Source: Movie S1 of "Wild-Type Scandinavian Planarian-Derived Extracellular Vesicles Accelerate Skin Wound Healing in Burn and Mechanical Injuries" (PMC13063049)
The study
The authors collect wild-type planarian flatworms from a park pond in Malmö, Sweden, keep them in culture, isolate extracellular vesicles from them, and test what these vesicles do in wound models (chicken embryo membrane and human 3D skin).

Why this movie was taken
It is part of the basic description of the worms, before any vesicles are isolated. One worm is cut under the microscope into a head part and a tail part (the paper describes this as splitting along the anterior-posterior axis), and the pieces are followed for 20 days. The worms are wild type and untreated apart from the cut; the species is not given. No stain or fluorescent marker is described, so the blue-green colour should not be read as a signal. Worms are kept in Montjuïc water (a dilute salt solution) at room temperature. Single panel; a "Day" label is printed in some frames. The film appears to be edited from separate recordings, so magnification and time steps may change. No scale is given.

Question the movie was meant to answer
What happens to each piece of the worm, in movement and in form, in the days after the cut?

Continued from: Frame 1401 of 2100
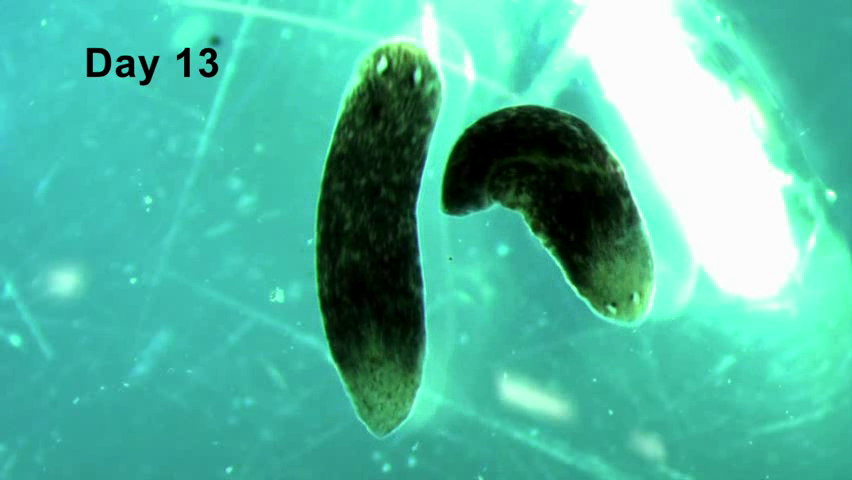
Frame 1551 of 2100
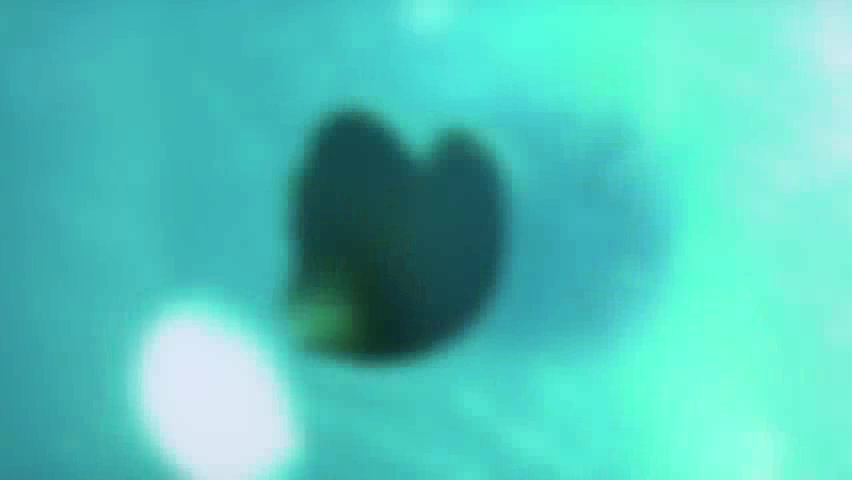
Both fragments keep moving head first, and the rebuilt head sits on a nearly straight, whole body. Late on Day 13 the tail fragment's new head stretches and narrows well beyond the slight extension I described, while its rear stays hooked; the head fragment advances front and rear, and its new tail draws into a point. On Day 14 the head fragment moves in two phases. It first bends and shortens slightly as its rear draws up, probably by longitudinal contraction; then its eyes push ahead and the body lengthens and straightens while the rear follows more slowly, so muscle-driven extension leads and gliding probably adds to it. The tail fragment creeps forward only about a twentieth of its length without changing shape, both eyes in paler tissue that grades into old pigment.

The two eye pairs are about equally spaced on Day 14, when the head fragment's front is drawn out and narrow. Stretch therefore strongly affects eye spacing, so it is a poor measure of head growth by itself.

Fine, apparently branching pale lines cross the tail fragment's trunk without indenting its outline. This favours gut branches over a persisting crease, though surface furrows remain possible.

The closing blur is another dissolve. Its heart-shaped body could be one folded worm or two in contact, so it is not evidence of fusion or regression.

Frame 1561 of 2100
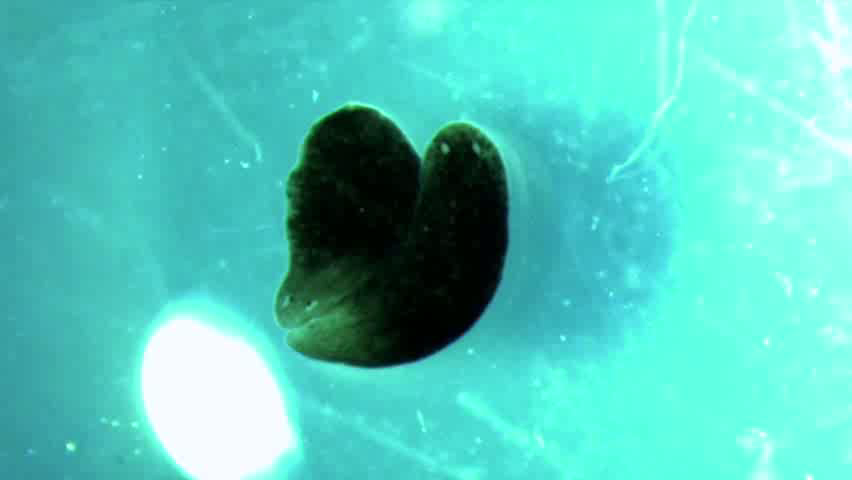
The heart-shaped body is two separate worms lying side by side, so the closing blur of Day 14 showed contact and not one folded animal or fusion. The fragments lie head to tail. The head fragment carries its widely spaced original eyes in dark tissue and curves round to its pale new tail, which rests against the tail fragment's rebuilt head.

That new head is a small, narrow lobe, its eyes roughly half to two thirds as far apart as the original pair, each a clear patch with a dark speck. A continuous boundary between it and the neighbouring tail shows that each keeps its own body margin. Both new ends are still paler than the trunks and grade into them, which fits incomplete pigmentation, though glare nearby probably exaggerates it.

The tail fragment is broad with a scalloped outer margin, probably from contracted body-wall muscle. Neither worm visibly moves as the picture sharpens, and no day is printed, so growth cannot be timed.

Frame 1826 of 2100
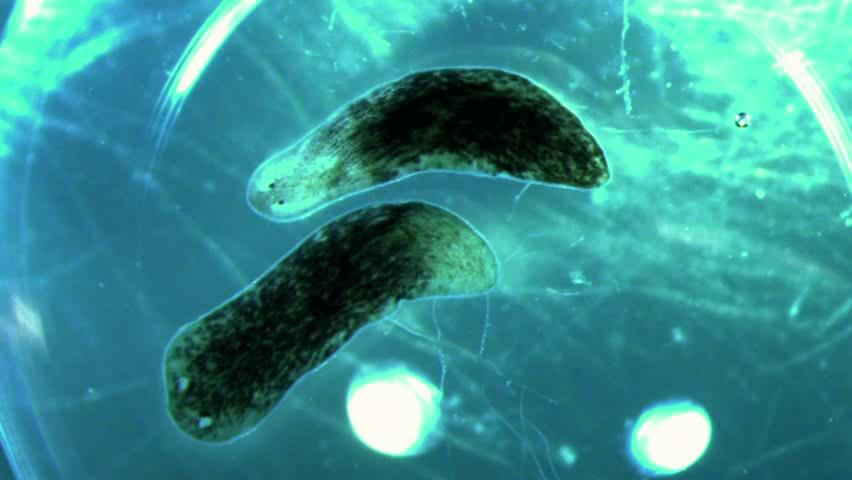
Both fragments now move as separate, smooth-bodied worms with a complete head-to-tail axis, while pigmentation of the rebuilt ends still lags. On Day 15 they remain in contact, and the tail fragment's new head narrows and pushes out slightly. By Day 16 they lie apart. The head fragment is short, with a deep notch behind its eyes that is gone on Day 17, so it was probably muscle contraction or folding rather than injury.

On Day 17 both advance eyes first. The tail fragment's new head pushes forward while its rear barely shifts, so this is mainly extension. The head fragment's rear follows its front, as expected when gliding accompanies slight lengthening.

The new head carries two dark-specked eyes in still-translucent tissue. Pigment streaks run into its base, and fine speckles cover the head fragment's new tail, consistent with pigment cells filling both, though stretching and brighter exposure also thin the tone. No crease interrupts the tail fragment's trunk, further supporting unfolding. Fine threads beside the bodies may be mucus.

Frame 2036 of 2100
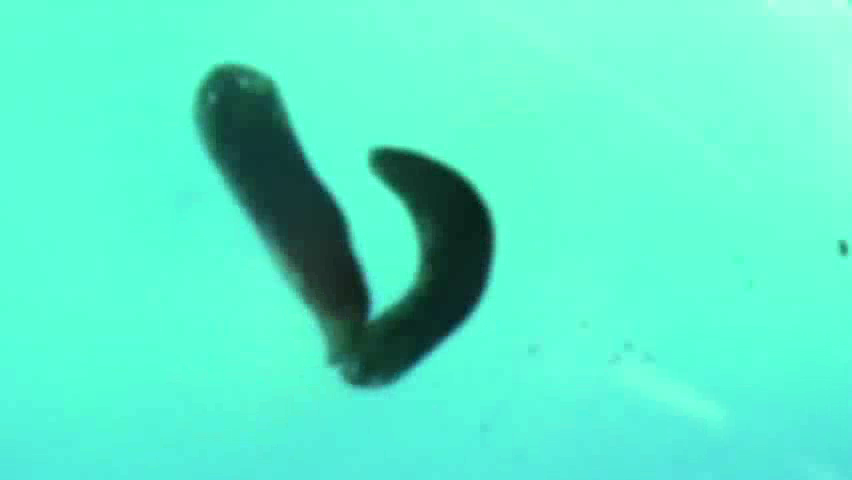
Both fragments extend and contract as whole worms. On Day 18 the head fragment pushes its eyes forward from a held tail, while the tail fragment slims from a short, scalloped crescent, its new head reaching out and its margin smoothing, as expected when longitudinal muscle relaxes and circular muscle squeezes. On Day 19 the head fragment does the reverse: its pale tail draws up faster than its head advances, probably by longitudinal shortening. The tail fragment hardly moves.

The new head looks paler than the new tail on Day 17 but darker on Days 18 and 19. This does not show a burst of pigment cells: the switch falls between two successive days, and the two ends had already changed order earlier, with the new head the darker one on Day 14. On Day 17 the new head is brighter than the water beside it, so reflected or scattered light adds to its tone. Pigment is probably still accumulating in both ends, as in another planarian that needs about two weeks to recover its body colour (PMC4969599), but these clips do not rank them.

In the final, blurred recording, both bodies are slender and touch at one end. Two widely spaced pale spots probably mark the head fragment's original eyes; the blur hides pigment detail.

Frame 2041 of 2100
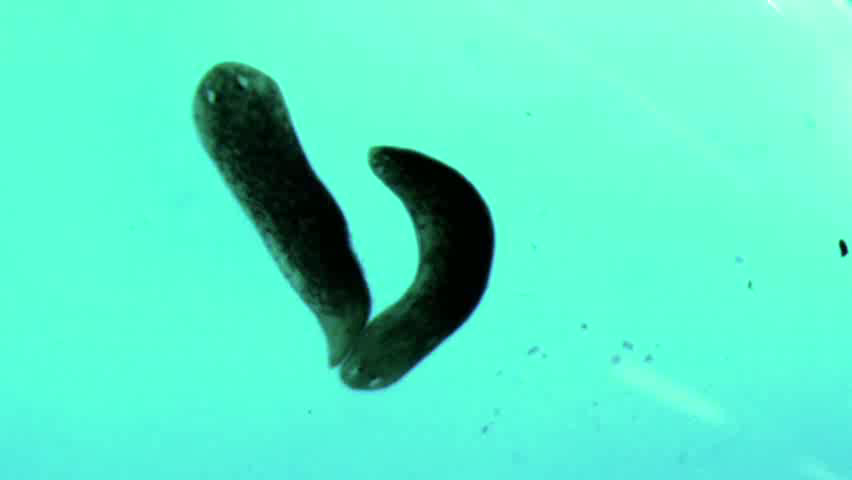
Both fragments are now complete worms in outward form, each with a pair of eyes at one end and a tapered tail at the other. Neither visibly moves as the picture sharpens. The wide pale spots are indeed the head fragment's original eyes. The curved neighbour is the tail fragment: its eyes sit only about 60% as far apart. Because head stretch changes this ratio from day to day, it fits a smaller new head here without proving one.

The contact is between the two rebuilt ends: the tail fragment's new head lies against the head fragment's new tail, with a distinct boundary that argues against fusion. The new head is speckled and close to its trunk in tone, while the new tail is still translucent at its tip. The even background makes this comparison fairer than earlier ones, so pigment cells may be further along in the head, although the thin tail tip also passes more light.

The tail fragment's smooth curve probably reflects longitudinal muscle shortened along its inner side, and no crease interrupts its outline. No day is printed, so the rate of pigmentation cannot be read.

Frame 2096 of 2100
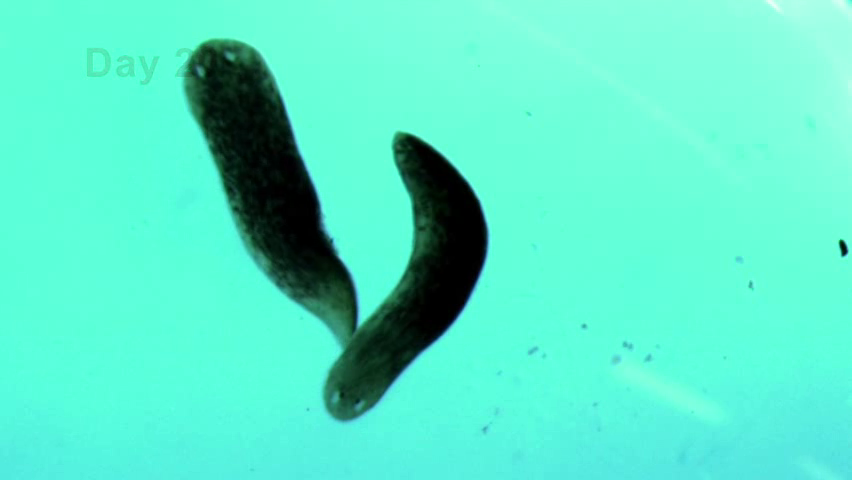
On Day 20 both fragments behave as independent whole worms, each leading with its own eyes. The head fragment advances at nearly constant length, its new tail keeping pace with its original eyes, so ciliary gliding probably carries it. The tail fragment moves differently: its new head pushes forward steadily while its hind end swings outward, mostly later, opening the crescent. It lengthens only slightly, so it is mainly unbending, probably as longitudinal muscle along the inner side relaxes, with some extension or gliding at the front.

The two rebuilt ends slide past one another as separate bodies, further weakening fusion. The new eyes remain closer together than the original pair, and the new tail is still paler than the trunk. External form and locomotion are thus restored at both ends, although proportions and pigmentation are probably unfinished. The movie does not resolve the rebuilt nerves or gut, nor show that a new brain directs these movements.

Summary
A planarian fragment keeps the means to move and to rebuild what it lost. Cilia probably drive gliding, while body-wall muscle changes its shape. In other planarians, neoblasts supply new cells and positional signals specify which end forms.

The uncut worm's eyes mark the head. After the cut, both pieces rounded up by Day 2, and both still changed shape. On Day 3 the head piece travelled eyes first while the tail piece stayed put; on Day 4 the tail piece bent and stretched. Pale blastema caps were clear by the recording between Days 5 and 6. On Day 6 the tail piece travelled cap first, with at most one forming eye visible in the cap. A clear pair of eyes stood in its still unpigmented cap on Day 7, about six days after the cut, and it crept eyes first on Day 9. Pigment then appeared to fill both new ends. By Day 20 two separate worms moved eyes first, the new tail still paler than the trunk.

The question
The movie answers clearly for outward form and partly for movement. The head piece kept its eyes, travelled by Day 3 (frames 276–386) and grew a tail. The tail piece first only changed shape (frames 109–257 and 411–611), travelled on Day 6 (636–736), and grew a head with a pair of eyes by Day 7 (frames 773–833), moving eyes first on Days 9 and 11 (973–1029, 1157–1229). Frames 2041–2096 show two complete-looking worms. Frames 636 and 898 show the blastemas growing.

Short, edited clips at changing exposure and magnification prevent growth or speed measurements, and only one cut worm is followed. Stem cells, nerves, gut and cilia are not resolved, so the mechanisms come from other work or remain guesses.

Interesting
1. The tail piece travelled cap first on Day 6, before a pair of eyes was visible, yet stayed still on Day 7 when the pair was present. Remaining nerve cords and old polarity may suffice for directed movement, or an early brain may already contribute. The movement is fairly certain, its control is not. Test: track many tail pieces continuously, image their cilia, and stain for brain neurons at first travel.

2. Eyes formed by Day 7 in tissue that stayed pale for many days more. This matches another planarian, in which eyespots return within six days and body colour takes about two weeks (PMC4969599). The order is clear; which rebuilt end darkened first is not, because their ranking changed with lighting. Test: fixed-exposure imaging of relaxed worms, with markers for eye and pigment-cell progenitors.

3. The new eyes sat about 0.4 times as far apart as the originals on Days 7–8 and about 0.7–0.8 times on Days 11–13. The pairs were equally spaced on Day 14, when the old head was stretched, and the ratio was about 0.5–0.7 afterwards. The new head may have widened after its eyes formed, but posture has a large effect, so confidence is low. Test: measure eye spacing against head width in relaxed worms over weeks, after cuts at several levels.

